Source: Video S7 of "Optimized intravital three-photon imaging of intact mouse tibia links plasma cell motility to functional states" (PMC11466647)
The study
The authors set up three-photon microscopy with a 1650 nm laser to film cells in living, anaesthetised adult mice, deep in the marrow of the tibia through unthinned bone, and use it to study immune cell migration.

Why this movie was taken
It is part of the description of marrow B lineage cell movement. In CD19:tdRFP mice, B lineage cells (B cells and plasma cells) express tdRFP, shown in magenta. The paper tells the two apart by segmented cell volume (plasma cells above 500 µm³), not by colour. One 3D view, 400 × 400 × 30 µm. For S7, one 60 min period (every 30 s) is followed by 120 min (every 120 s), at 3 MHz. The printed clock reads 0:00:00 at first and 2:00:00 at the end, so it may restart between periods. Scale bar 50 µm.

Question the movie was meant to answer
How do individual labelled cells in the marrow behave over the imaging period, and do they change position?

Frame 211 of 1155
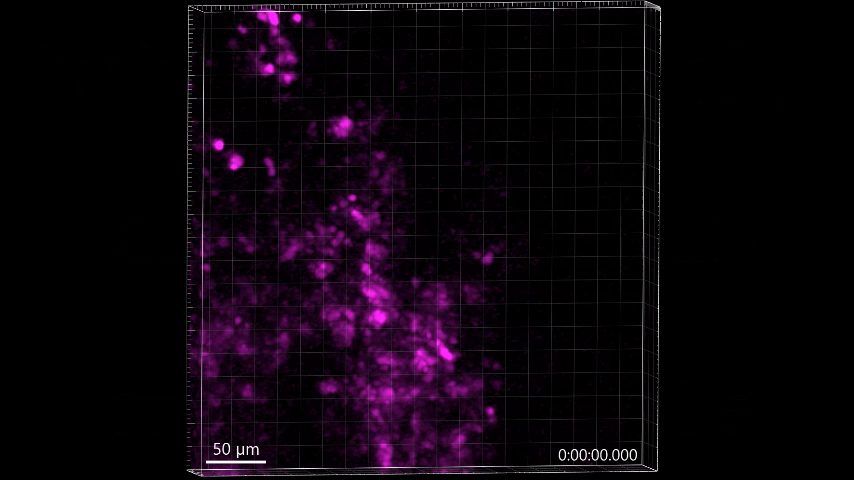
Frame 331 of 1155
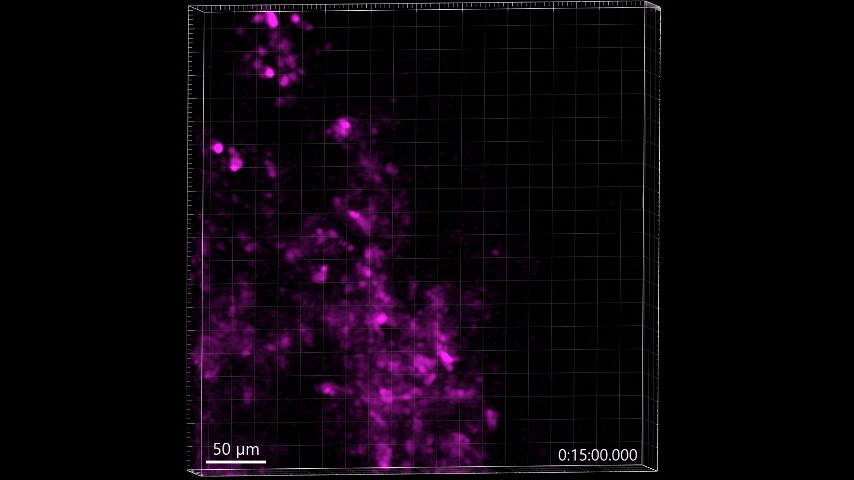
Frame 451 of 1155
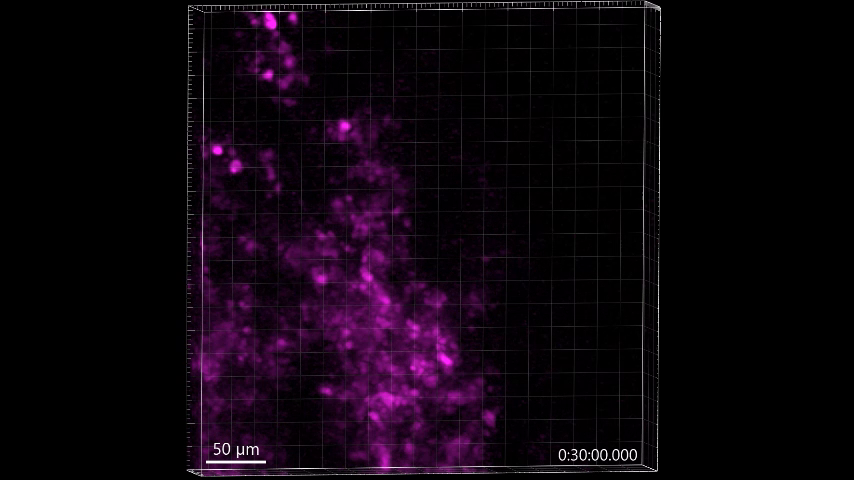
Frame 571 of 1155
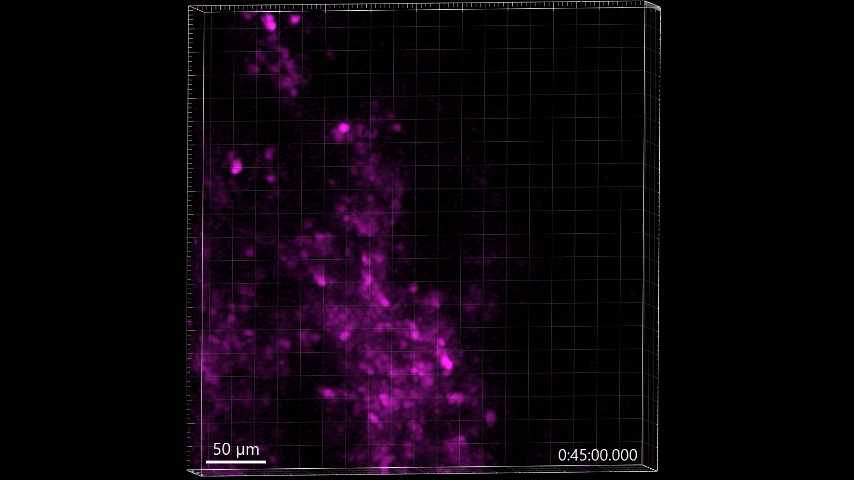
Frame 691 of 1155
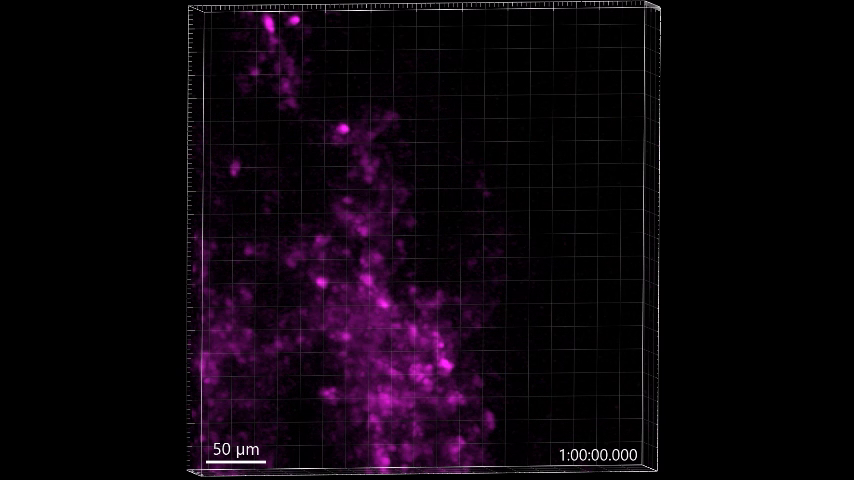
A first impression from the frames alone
One anchored cell repeatedly gains and loses an upper partner or extension at the same place. The lower, compact body stays for both recordings. A body or extension is continuous with its upper end early (frames 211-331), is separate or reduced around 452-505, and appears as a thin tail or spot around 559-571 and 666. It is a continuous bent form again at 909 and is gone by about 6-12 min of the second recording. Repeated return to the same side suggests a preferred path or docking site at this cell rather than random overlap. A process extended and withdrawn by one cell, or passers-by on a shared stromal strand, would be different biology. Both are inference: the projection cannot separate them.

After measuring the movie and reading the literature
Still marrow cell's flickering partner is mostly noise
A labelled bone marrow cell that seemed to gain and lose a neighbour or arm on one side kept a faint neighbour there in nearly every image of two recordings, and most of the apparent coming and going looks like image noise.

Two needed tests could not be run: depth of the upper features, because the movie is a 30 µm projection, and the effect of denoising, because raw stacks were not available. What follows concerns one cell.

The question is whether one stationary B lineage cell at the edge of the labelled marrow repeatedly receives a partner, or extends and withdraws an arm, at a preferred place. The first reader judged from spaced stills; I read all 182 time points.

The lower cell stays throughout, and so does its supposed visitor. Aligned on the cell, a round spot about 16 µm above it appears in 16 of 16 block averages. It scores 0 gains and 0 losses in both recordings; the neck between them scores none in recording 1 and one loss and regain in recording 2.

Most change between stills looks like noise. Spot brightness hardly predicts the next image (lag-1 0.12 and 0.10), shows no two states, and fluctuates no more than other fixed sites. A cell that really disappears gives lag-1 0.99 and clear two-state values. Frames called 'reduced' (479, 503) have necks as bright as frames called 'tail'.

Some results go against this. Bridge brightness over recording 1 is not random (p=0.002), mainly because the neck falls once between about 12 and 20 min; weaker excesses remain (p=0.04 for the bridge, 0.02 for the spot, uncorrected). The neck is also brighter in the first two images of recording 2. The spot holds steady (ratio 1.01) while the neck falls to 0.79, so bleaching is not the cause. But 9 of 50 tracked sites fall as far, and the cell drifts about 8 µm down the image. A neighbour leaving, a cell shortening and a z shift are not separable.

If stationary cells were docking sites, repeated occupancy should be enriched beside them. It is not: S6 3P 8/122 beside v 23/189 away, S10 10/99 v 42/300, S8 10/44 v 13/92. Repeated occupancy itself is common in this tissue, so seeing it at one site would say little. S6 and S10 may be the same field, and same-side return was not tested there.

The source text and figures examined give motility classes and pooled tracks, not contacts at one cell. Sessile, clustered marrow plasma cells are already described (PMC11186632). What is left is a stationary cell with a persistent dim neighbour and one unexplained dimming, which is ordinary. A preferred docking site is not supported.

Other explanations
1. One-off departure, shortening or fading at the neck in minutes 12-20 of recording 1. The fall is seen; its cause is untested. Biological cause about 40%. For: spot unchanged (1.01), so not global bleaching. Against its being special: 9 of 50 locally tracked sites fall as much or more (ratio 0.81 or lower), and the cell moves about 10 px (8 µm) down the image, from 353.5 to 359.5 by about minute 27, across the fall. Drift with a z component could do this.
2. A process repeatedly extended and withdrawn by the lower cell: about 5%. It needs coherent absences; spot 0 losses, neck 1 loss in 182 time points, and spot and neck do not covary (r=0.02, 0.15).
3. Repeated docking at a preferred site: about 3%. It needs an empty state, arrivals, and enrichment beside stationary cells; none was found.
4. Gap and rendering change between recordings: contributes to the frame 691 to 909 difference (background 84 to 64).
5. Wrong cell chosen: another flank cell near x=490, y=423 is also a persistent elongated, often two-lobed object in 16 of 16 block averages; its brightest point does wander (lag-1 0.40 and 0.15).

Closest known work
Nearest: PMC11186632 (passages opened). Long-lived plasma cells in mouse tibia marrow are sessile and clustered, and less motile inside clusters (citing earlier work). Same: a stationary cell beside labelled neighbours. Different: population data with plasma cell reporters; no repeated contact at one site in the passages read. Nothing is left as new beyond an untested single dimming at one site.
PMC12143615 (passages opened): same laboratory's protocol; documents low SNR (1.8 dB before denoising, about 5 after), Noise2Void and z drift. No docking in the passages read.
PMC11466647 (source, passages opened): two motility classes.
PMC7408492 (not opened; abstract opening): stromal contact supports plasma cell survival, ex vivo.
PMC7237890 (not opened; abstract opening): T cells latch on to perivascular stroma in spleen; different cell and organ.

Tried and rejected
Tracking and aligning on the cell; autocorrelation, permutation, mixture and run-length tests; twelve angles at two distances, where only the slow neck fall (lag-1 0.65 at 120 degrees) and another slow change at 180 degrees (0.60) stand out. Whole-field registration was rejected: the drawn grid is fixed and it corrected about 4 px while the cell moved 10. The first cross-movie census was rejected for fades and duplicates; a check replaces it, and S6 2P, still with fades, is not used. The pair count in a check (repeat pairs S7 3/12 and 6/17 without drift correction, S6 3P 22/360, S10 27/250, S8 no anchors) counts some sites twice and has no far control; a check replaces it. The S7 counts in it are high but confounded by uncorrected drift, and were not repeated with tracking.

